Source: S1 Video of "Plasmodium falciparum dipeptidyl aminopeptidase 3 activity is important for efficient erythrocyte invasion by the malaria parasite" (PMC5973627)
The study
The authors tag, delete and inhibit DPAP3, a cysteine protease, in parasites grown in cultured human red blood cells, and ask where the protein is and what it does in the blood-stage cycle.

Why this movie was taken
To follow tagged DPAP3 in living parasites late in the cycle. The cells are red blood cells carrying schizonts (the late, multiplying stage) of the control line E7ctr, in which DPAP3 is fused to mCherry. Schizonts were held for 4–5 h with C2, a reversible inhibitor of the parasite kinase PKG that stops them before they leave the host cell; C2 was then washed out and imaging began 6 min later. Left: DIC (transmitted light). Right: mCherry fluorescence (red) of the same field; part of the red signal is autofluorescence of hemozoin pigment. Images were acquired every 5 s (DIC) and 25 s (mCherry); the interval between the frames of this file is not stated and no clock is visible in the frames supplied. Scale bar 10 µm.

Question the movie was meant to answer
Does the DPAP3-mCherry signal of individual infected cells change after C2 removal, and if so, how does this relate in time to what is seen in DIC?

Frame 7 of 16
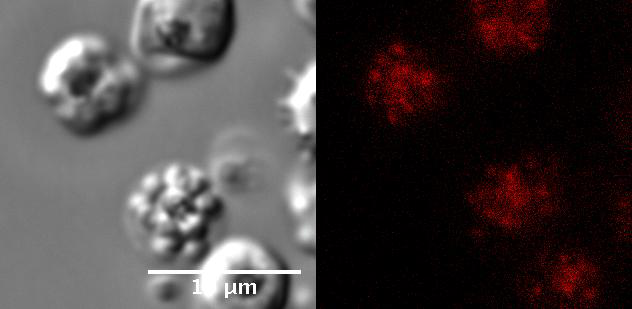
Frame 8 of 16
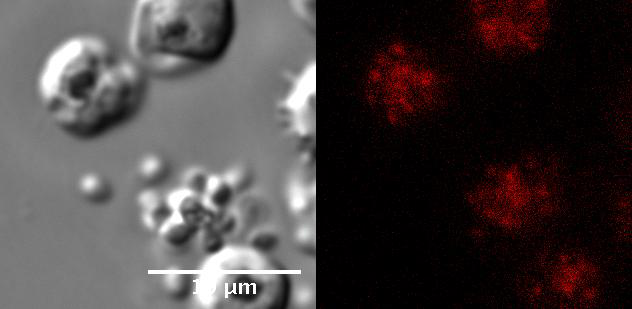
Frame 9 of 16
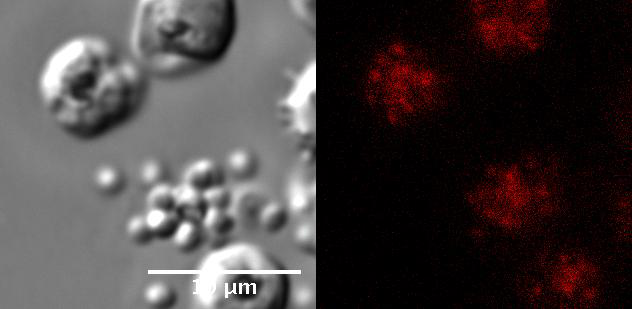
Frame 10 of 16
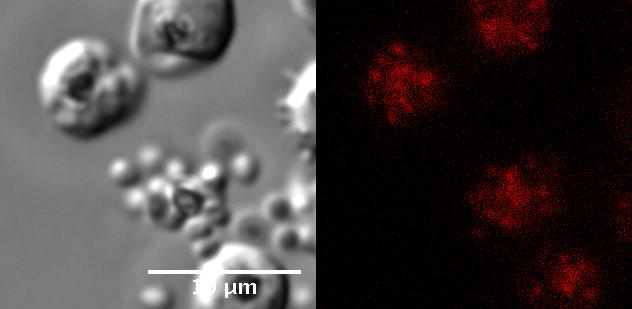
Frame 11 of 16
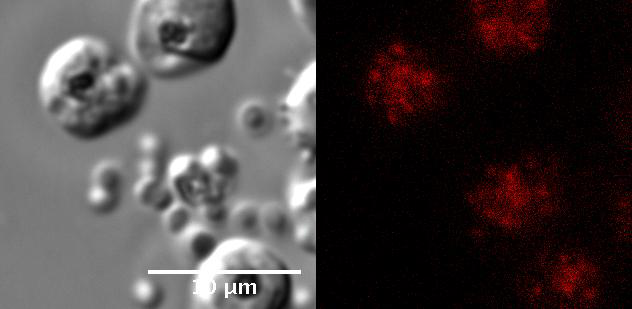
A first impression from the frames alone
DPAP3-mCherry falls in two steps, the second after the host cell has opened. Seen: the image shown at frame 7 matches the opened cell and is about a third weaker and more diffuse. The image first shown at frame 12 has lost about half of what remained, while the closed neighbours do not fade. Known: proteins discharged into the vacuole or host cytosol should escape quickly once both membranes are open. Inference: the later loss could be continued secretion by free merozoites, slow escape from membrane remnants or a sticky pool, or merozoites leaving the focal plane. Continued secretion would matter most, because it would place part of DPAP3 release outside the host cell.

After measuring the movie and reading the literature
Protease signal keeps falling as parasites scatter
When a malaria-infected red cell bursts, the glow of a tagged parasite protease falls and then falls again once the parasites are free, but in a single focal plane this cannot be told apart from parasites drifting out of focus and already released protein washing away.

DPAP3 is a protease stored near the apical tip of malaria merozoites. The first reader saw its mCherry signal fall twice in a bursting schizont, the second time after the host cell had opened, and asked whether free merozoites go on secreting. The test that would decide this, whole-volume signal or a non-secreted marker, cannot be run on these movies.

The fall is seen. The file contains four distinct red images. Summed signal goes 574k, 355k, 255k in a wide box and 511k, 339k, 198k in a tight one, so the second loss is 28-42% of what remained. Closed neighbours do not fade; they brighten about 15%, which excludes bleaching but shows a focus or illumination change. At 25 s per image, two steps cannot be told from a smooth decline.

A fall after opening repeats in 8 of 8 events measured in S2, S3 and S4. In 5 of 8 an earlier drop precedes it in a still compact cell: about 21% in S2, about 20% in S4 c25 and c30, 15% in c56, a third in c27. S4 c12 and c31 drop in one step.

The cause is untested. If stores were being discharged, apical puncta should dim. In 2 of 9 events, the main movie and S3, they do not at release. In 7 of 9, S2 and all six S4 events, they do, to about 0.7-0.9 of the previous level. That count speaks against pure dispersal, but packed puncta overlap before release, and merozoites then leave focus and region. A simulation without any loss gives 0.59-0.68 of the flux at middle spread, enough for the main movie, while its punctum ratios are too variable to decide. S2 and S3 also have clipped black levels. I favour scattering plus wash-out of already discharged protein (about 60%); continued secretion stays possible (about 20%).

The paper prints this same cell in Fig 2B, including the dim 'ruptured RBCM' image, but Fig 2C quantifies only the first drop. It states that secretion before egress is partial, and S4 Fig shows DPAP3 in free merozoites; S3 Fig adds no time course. PMC5839547 reports incomplete secretion before egress and mentions post-egress secretion, from blots. One side note: the 'PVM breakdown' still already has a merozoite outside the cell, so it is a weak example of loss before host rupture.

What remains is an already pictured fall, now counted in nine events, with its cause open.

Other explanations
1. Continued secretion by free merozoites (about 20%). For: punctum dimming in 7 of 9 events, with further dimming in S4 c30 (to 0.53-0.72 of the first free image) and S2. Against: main and S3; S4 c56 stays at 0.80-1.06 and c31 at 0.82-1.11 until a late 0.67; overlap of packed puncta before release inflates the starting value. Retention of DPAP3 by free merozoites (Fig 2A, S4 Fig) shows release is incomplete but does not exclude slow release.
2. Mainly slow escape of a discharged or sticky pool, little geometric loss (about 15%). For: frame 7 is diffuse. Against: motion blur can do the same. Not testable here.
3. Other, including focus shift (about 5%): neighbours brighten at frame 12, so focus did change.
Photobleaching: excluded in the main movie by unfaded neighbours.
Display clipping: small in the main movie; severe in S2 and S3 (91-99% of background pixels in all but two S2 images are zero; those are 75% and 86%), so late losses there are overstated.
Sampling: a smooth decay would look like two steps at 25 s.

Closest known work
PMC5973627 (opened; source): same cell and protein; first drop quantified, partial secretion before egress stated, later drop only pictured.
PMC5839547 (opened): nearest independent result. DPAP3-HA in free merozoites and supernatant, 'not completely secreted before merozoite egress', and 'secretion post-egress' is mentioned. Western blot, no live timing. What is left as new is only a live, image-by-image description of the fall after opening, with its cause unresolved.
PMC13183284 (opened): live exoneme exocytosis reporter with a vacuole-membrane marker; exocytosis begins hours before egress. Different protein and reporter.
PMC3649973 (not opened, abstract): PKG-dependent discharge. PMC2816683 (not opened, abstract): external signals trigger sequential organelle release.

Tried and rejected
Punctum brightness as a test between discharge and dispersal: 2 of 9 events speak for dispersal, 7 of 9 show dimming, so I no longer use it as decisive. The dispersal simulation reproduces flux loss but its punctum ratios vary too much with the settings (first run in a check gave 0.90±0.23). Wider discs in S4 were contaminated by neighbours. Hemozoin-only cells as a dispersal control: not used, because hemozoin stays in one body. Bleaching and saturation rejected for the main movie. S4 event c8 was measured but left out of the count because neighbours contaminate its region and its DIC was not checked closely; its puncta also dim.

